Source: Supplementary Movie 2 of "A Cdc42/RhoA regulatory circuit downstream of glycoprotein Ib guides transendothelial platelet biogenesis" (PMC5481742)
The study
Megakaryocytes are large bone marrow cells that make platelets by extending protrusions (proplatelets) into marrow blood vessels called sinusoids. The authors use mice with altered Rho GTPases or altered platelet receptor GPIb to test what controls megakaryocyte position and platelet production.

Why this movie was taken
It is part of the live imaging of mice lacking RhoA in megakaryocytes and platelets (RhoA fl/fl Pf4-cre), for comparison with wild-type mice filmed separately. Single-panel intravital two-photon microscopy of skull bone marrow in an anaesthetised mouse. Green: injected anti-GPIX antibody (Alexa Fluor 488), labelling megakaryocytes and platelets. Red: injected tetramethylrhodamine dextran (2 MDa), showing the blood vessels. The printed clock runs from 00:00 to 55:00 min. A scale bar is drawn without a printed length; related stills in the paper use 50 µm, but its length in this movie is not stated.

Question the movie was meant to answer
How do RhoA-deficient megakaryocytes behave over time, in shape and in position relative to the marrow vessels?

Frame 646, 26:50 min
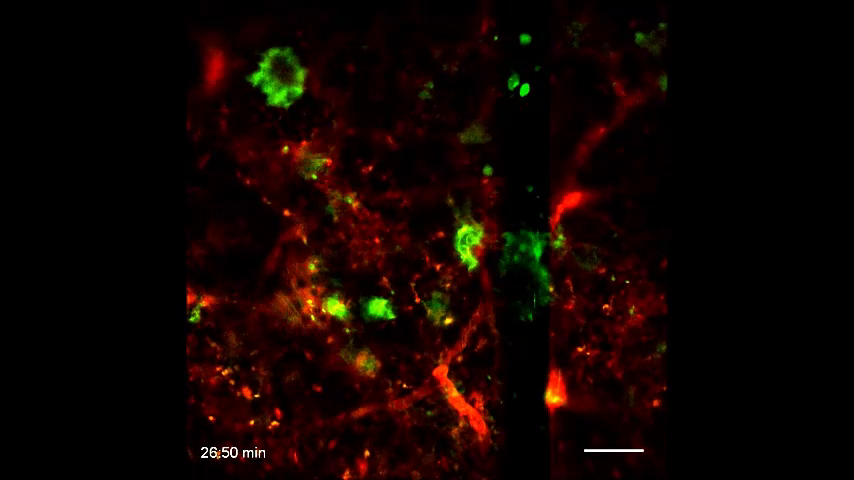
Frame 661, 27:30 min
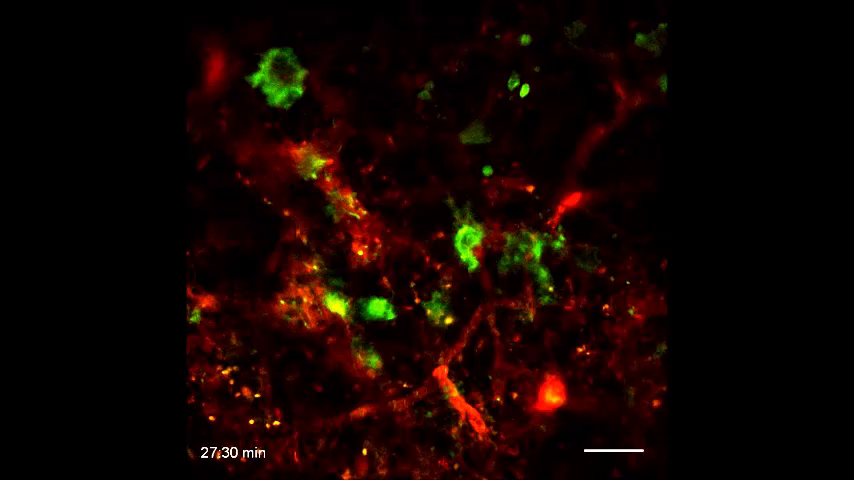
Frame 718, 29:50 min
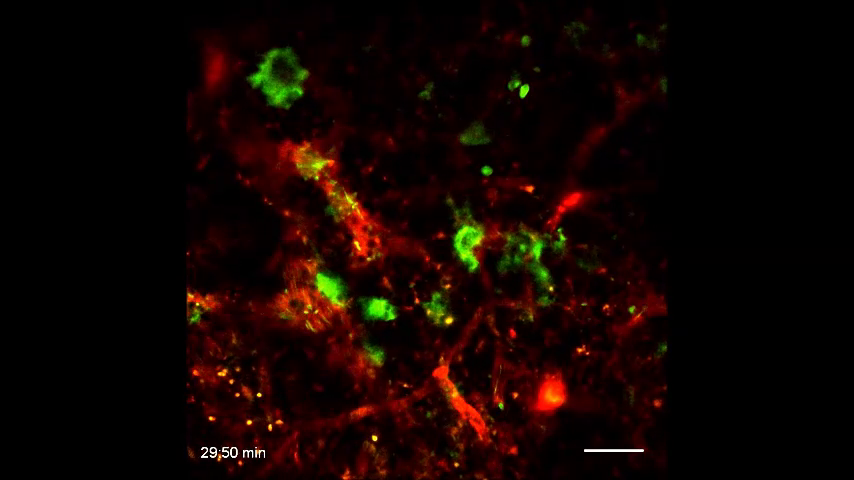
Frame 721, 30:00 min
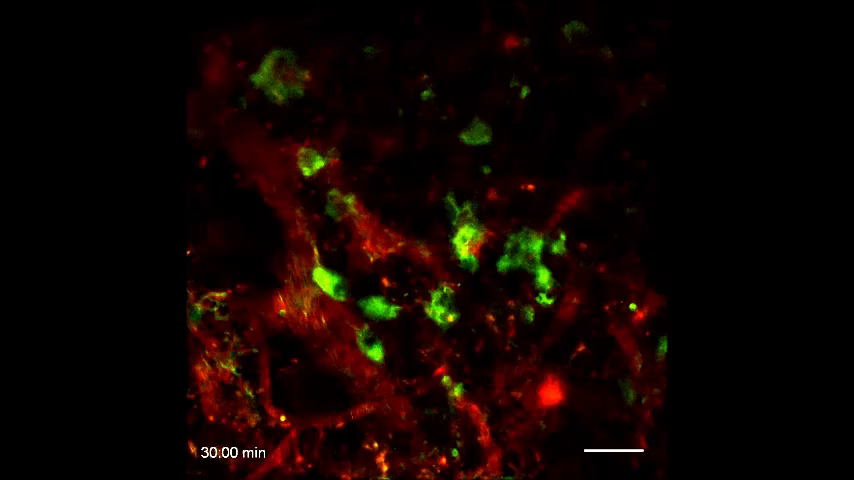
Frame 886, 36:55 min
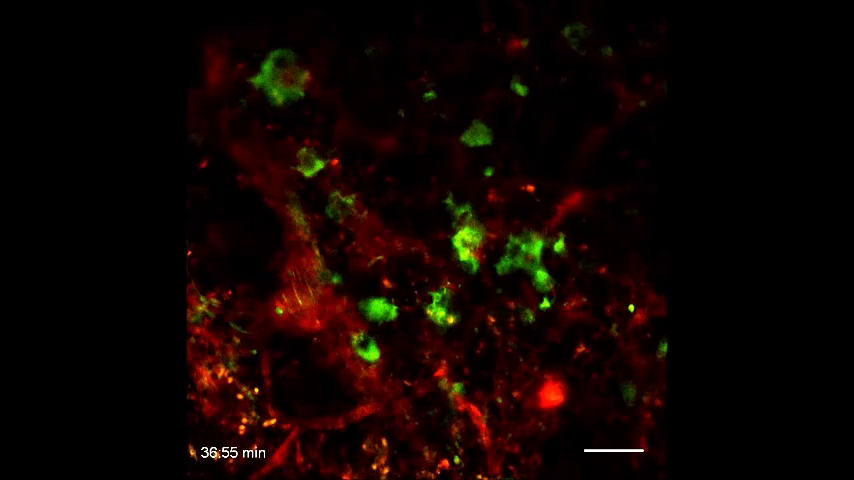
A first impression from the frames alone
A megakaryocyte-sized body passes from the vessel edge into a sinusoid and travels along it in one piece. Frames: a compact GPIX-positive body about as large as the blocky cell parts from it (about 23:30-26:50) and lies at the junction lumen. From 30:00 it lengthens along the broad branch, dims, and a body reappears farther along the same path (39:15, 40:55) before reaching the field edge. The blocky neighbour neither moves nor shrinks. Known: megakaryocytes normally keep the cell body in the marrow and send protrusions through the wall. Inference: without RhoA the stop at the wall fails and a whole, or nearly whole, cell enters. The dim stretch at 34:30-37:45 leaves its identity probable, and the unlabelled endothelium leaves the crossing unresolved.

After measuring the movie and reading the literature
RhoA-lacking megakaryocyte enters a marrow vessel, already reported
In a mouse lacking RhoA in its platelet-making cells, one body about as big as a whole megakaryocyte moves into a marrow blood vessel and slides away along it, as the paper itself reports and pictures; whether that body is a whole cell with a nucleus or a large fragment cannot be told from this movie.

The event is seen once, in one movie, and it is the paper's own result. The tests that would prove a whole cell crossed the wall (nucleus, endothelium, 3D) cannot be run on this single-plane, two-colour movie. A dark-centre test for a nucleus failed its positive control.

What is seen: a green body appears as a faint smear below the blocky megakaryocyte, brightens beside it and stands apart by 25 min. It then covers 540 px against the neighbour's 626 px, about 375 um2 if the bar is 50 um. It moves into the dextran-filled branch, reaches about 560 um2, stretches, and travels some 138 um in 11 min. The first reader feared that the dim stretch broke its identity; a kymograph shows one continuous streak and green-only crops one elongating object. The plane changes at 718-721, but the movement runs on both sides.

Two details change. 'Parts from the blocky cell' is doubtful: the body is first seen separately and the neighbour loses no signal. 'In one piece' is undecided. The body is smaller and dimmer at exit, with a trailing strand, a scrap and a knob in the area. But signal in a corridor covering the whole path falls from 124k to 24k and then recovers to 66k, while static cells drift by -40% to +66%. Focus therefore explains at least part of the loss, and shedding is not established.

The other movies do not add a second clean case (0 of 5). In Movie 5, also RhoA-null, a 220-280 um2 piece leaves while its megakaryocyte stays, so a fragment can look much like the exiting body. Wild-type Movie 1 shows only a smaller tailed proplatelet leaving.

The paper says entire RhoA-null megakaryocytes transmigrate, citing this movie, and Fig. 3e marks this very body at 23:55 and 30:55. Its sections, electron micrographs of nucleated intrasinusoidal cells and genotype counts carry the claim about RhoA; this one event does not. Lung megakaryocytes were not raised. PMC6211653 found large protrusions, and one nearly whole cell, entering sinusoids without RhoA loss.

My reading: a whole or nearly whole cell entered (0.55), with a large fragment the main rival (0.33). Cause and mechanism are untested here. Only the track after 30:55 goes beyond what I read in the paper, so interest is low.

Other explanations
1. Large proplatelet-like fragment of a megakaryocyte lying out of plane: about 0.33. For: Movie 5, 1 of 1 clear RhoA-null fragment release; strand and smaller exit body; the authors mark a proplatelet ahead of the body at 30:55. Against: entry area is that of the neighbouring cell.
2. Lobe of the blocky cell: about 0.07. For: overlap at 523-580. Against: first seen as a separate smear; neighbour loses no signal.
3. Two bodies joined by eye across the dim stretch: below 0.05; continuous streak and crops.
4. Movement produced by the plane change: below 0.05; it occurs on both sides of the change. Focus drift as the main cause of the brightness dip: likely.
5. Already in the lumen and coming into plane at 400-523: about 0.1, overlapping the main reading. It would remove the observed crossing but not the intrasinusoidal travel.

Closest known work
PMC5481742 (source, opened): same movie, same body, same conclusion; its stills stop at 30:55. What is left over is only the later track to the field edge.
PMC6211653 (passages opened): most megakaryocytes in non-thrombocytopenic mice enter sinusoids as large protrusions; a detached protrusion and one cell with most of its body and nucleus already in the lumen were seen by correlative EM. It lists Tavassoli and Aoki 1981, 'Migration of entire megakaryocytes through the marrow-blood barrier' (title only). Same: large or whole-cell entry. Differs: no RhoA loss.
PMC8063926, PMC12507435, PMC5527048: abstract openings only, on wall crossing, anchoring and slow marrow migration.

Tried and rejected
Went against my first draft: the corridor budget dips and recovers (24k to 66k), so '37% leaves' is not a measure of shedding. Dark-centre test: failed its positive control, discarded. Identity break across the dim stretch: rejected. Signal loss from the blocky cell: none. Plane change as cause of movement: rejected. Dextran exclusion: unusable, red inside the body exceeds its surroundings (106-164 against 42-91), possibly bleed-through. Range map: does not separate wild type from RhoA-null. One script ran out of memory and was rerun.

